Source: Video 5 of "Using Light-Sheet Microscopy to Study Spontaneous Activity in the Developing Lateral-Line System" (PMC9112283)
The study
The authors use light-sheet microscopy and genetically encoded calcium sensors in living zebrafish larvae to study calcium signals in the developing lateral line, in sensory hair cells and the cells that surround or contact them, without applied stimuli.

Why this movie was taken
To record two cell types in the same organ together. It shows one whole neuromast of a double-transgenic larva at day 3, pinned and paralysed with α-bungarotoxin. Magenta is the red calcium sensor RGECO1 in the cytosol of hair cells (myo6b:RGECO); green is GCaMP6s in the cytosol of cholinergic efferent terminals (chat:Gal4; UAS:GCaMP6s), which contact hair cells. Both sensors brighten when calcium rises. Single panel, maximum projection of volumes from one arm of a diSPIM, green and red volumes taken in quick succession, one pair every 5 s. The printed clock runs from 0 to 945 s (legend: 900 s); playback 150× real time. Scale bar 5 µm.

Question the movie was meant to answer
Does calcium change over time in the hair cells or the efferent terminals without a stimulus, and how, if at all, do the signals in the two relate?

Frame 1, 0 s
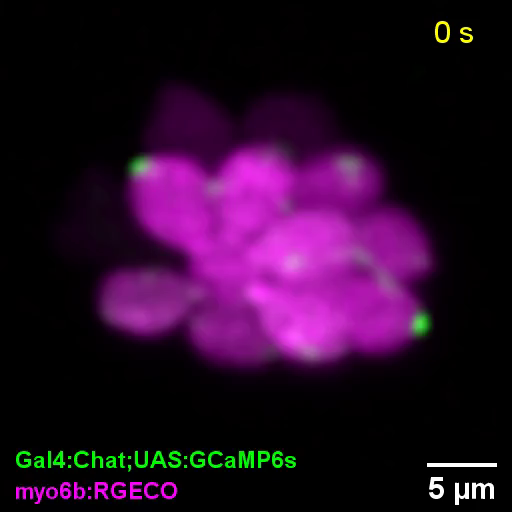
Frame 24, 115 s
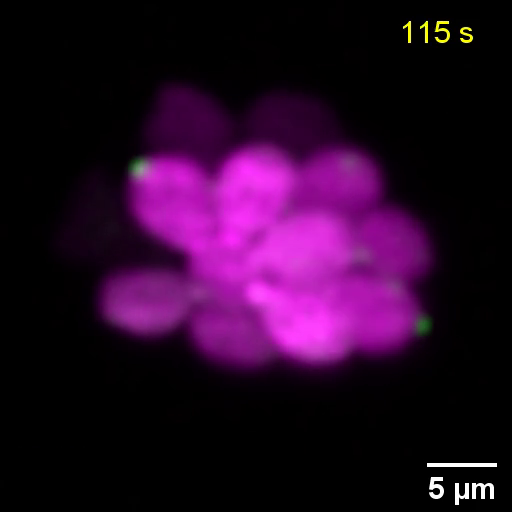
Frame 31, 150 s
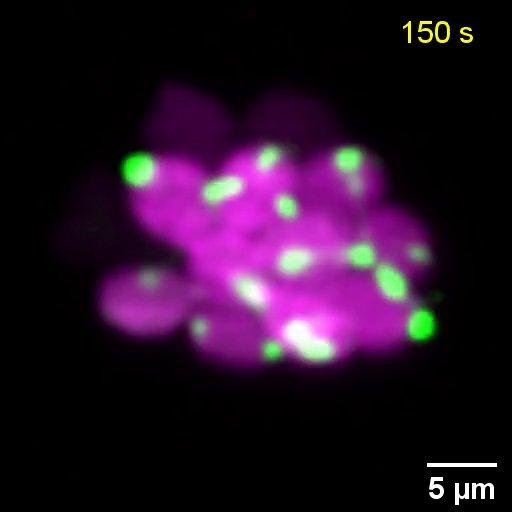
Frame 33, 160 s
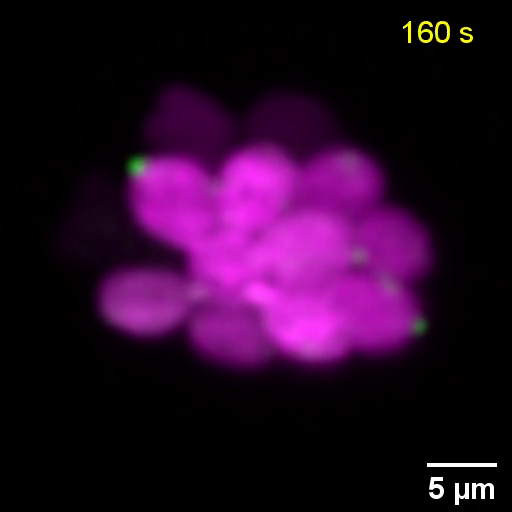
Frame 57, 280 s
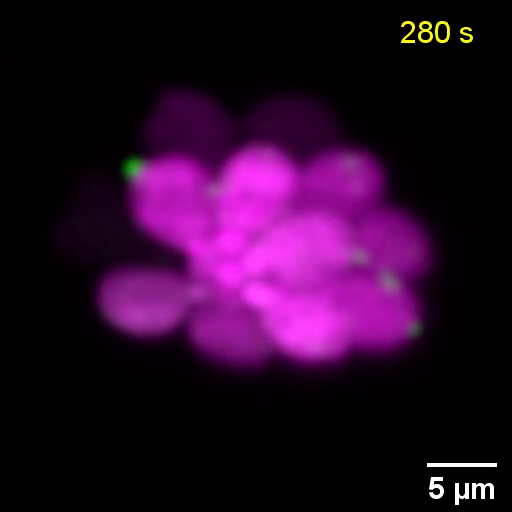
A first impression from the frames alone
Resting GCaMP6s moves between boutons: the right outer one fades while the cleft bouton emerges. Seen: at rest early (25-135 s) the upper-left and right outer boutons are the clear spots and the cleft bouton is barely detectable. By about 280 s the right outer bouton is nearly gone at rest, and from about 400 s the cleft bouton is regularly visible, clearest around 590-755 s, with a faint cap also appearing over the upper central cell. Both the fading and the emerging bouton still fire strongly in bursts. Inference: bouton-specific resting calcium could shift, perhaps with accumulated load in some terminals. Bleaching alone would not make another bouton brighter. Slow sample tilt or local drift is a serious alternative.

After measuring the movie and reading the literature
Nerve-ending brightness drifts, probably from sample movement
In one fish, some nerve endings on a sensory organ slowly dim and others brighten between bursts; in both named endings the burst flashes change in the same direction, so movement between widely spaced image planes (not directly visible here) is a better guess than a shift in resting calcium.

The deciding test cannot be run: the movie is a maximum projection without an inert marker, so neither depth movement nor sensor amount is seen. The cause below is inferred, for one neuromast.

The observation is real. Over 111 rest frames the right outer bouton falls from a median peak of 93 to 48, and the cleft bouton goes from hidden in hair-cell background (45) to 117, then 100. It is incomplete: the upper-left bouton nearly doubles within 150 s, and right middle, right2 and centre reverse direction. These are individual wanderings, not an exchange between two boutons.

If the captured amount of sensor changes, rest and burst brightness should move in the same direction. I matched early and late bursts on the signal of all other boutons. Both named boutons agree: cleft rest x1.74 and burst x1.37, right outer 0.74 and 0.84. So do 11 of all 16 with fixed regions and 12 of 16 with regions that follow the bouton (rho 0.63 and 0.71). The rest disagree, the centre bouton doubles its bursts with unchanged rest, and without three dim boutons the fixed-region link weakens to p=0.064. An earlier gain fit was also weak. This supports a change of captured sensor without proving it.

A resting-calcium change can also enlarge small bursts, because the sensor is non-linear. It should not enlarge large ones (model). Cleft, cap and R11 gain in large bursts too, which speaks against it there. Right outer and right middle show the pattern that resting calcium would give, but both clip at the display limit, so for the fading bouton it stays open.

Why sampling is the leading guess: planes are 2 µm apart, axial resolution in beads is about 1.5 µm, and the three boutons outlined shift by up to about 1 µm or change shape although the hair-cell image is registered. True bouton remodelling would look similar. The authors corrected drift and discarded stacks with excessive z drift, which counts against large movement but not micrometre-scale tilt.

Accumulated calcium load is contradicted in 3 of 5 boutons tested: cleft, right outer and cap are dimmer after heavy bursting once detrended; right middle is slightly brighter and upper left shows nothing. Bleaching alone cannot make boutons diverge.

The source paper's text, Figures 3 and 7 and Supplementary Figures 6 and 7 do not report the drift, and its erosion baseline removes it. None of three other movies opened contains efferents. The nearest known result is z-motion artefact in cortical boutons, PMC7318612. Raw z-stacks or an inert label in the same axon would decide.

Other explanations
1) Real bouton growth, shrinkage or sensor redistribution, about 20%. For: same-direction rest and burst changes in most boutons, outline changes (cleft burst area 644 to 1049 to 941 px). Against: projected area depends on brightness and depth; several boutons reverse within minutes. Not excluded. 2) Bouton-specific resting calcium, about 18%. I first argued that it would not enlarge bursts; a Hill model of GCaMP6s (assumed constants) corrected this: a resting rise that lifts rest x1.72 gives small events x1.28 but large ones about x0.95-1.04. Cleft (small 1.37, large 1.29 despite clipping), cap (1.34, 1.60) and R11 (1.63, 1.67; fixed ROI) do not show that fall. But right outer (0.79 small, 0.90 large) and right middle (1.15, 0.87) DO fit it; both also clip, so they cannot decide. Thus for the fading bouton resting calcium remains open. 3) Calcium load from bursts, about 2%: cleft stays high through the 640-760 s silence (about 123, 129, 118, 114; trend p=0.12) and its detrended rest is negatively related to bursts in the previous 100 s (-0.39); right outer -0.41, cap -0.28; but right middle is +0.27 (p=0.004) and upper left +0.08 n.s., so load is contradicted in 3 of 5 boutons tested, not all. 4) Bleaching or global scaling alone, about 1%: cannot give opposite trends; eight red regions change 0.95-1.08. 5) Hair-cell bleed into green: real, slope 0.24-0.27 in all six windows; masks the early cleft bouton but cannot create its trend. Mixed or other causes: remaining 4%.

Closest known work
Nearest: PMC7318612 (passages opened): z-motion changes brightness of small GCaMP-labelled synaptic boutons. Same kind of artefact; differs in single-plane two-photon, mouse cortex, movement with locomotion. What is left is only a probable instance in a zebrafish neuromast with sparse light-sheet planes and minutes-long drift. PMC5792425 (passages opened): persistent axonal boutons change size over hours but are stable within sessions, in adult mouse cortex; argues mildly against fast growth. PMC8545859, PMC6947483 (passages opened): lateral-line efferent synapse and motor-copy signals; no bouton-specific resting drift in the passages read. PMC10842353, PMC6441074 (search openings only): presynaptic resting calcium in other neurons.

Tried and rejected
First event match used 12 chosen boutons and a whole-organ reference that included the tested bouton: rho 0.71, 11 of 12 same direction. Repeating on all 16 with leave-one-out reference lowered concordance to 11-12 of 16; the wider result is used. ROI radius 14, 20, 26 px: rho 0.71, 0.63, 0.61. Pixelwise gain fits: first had an invalid single-burst window, second weak. Plane tilt: R2 0.39 rest, 0.36 gain. Red modes correlate raw (cleft 0.67) but not high-passed. No multiple-test correction; boutons in one fish are not independent, so p values are descriptive.

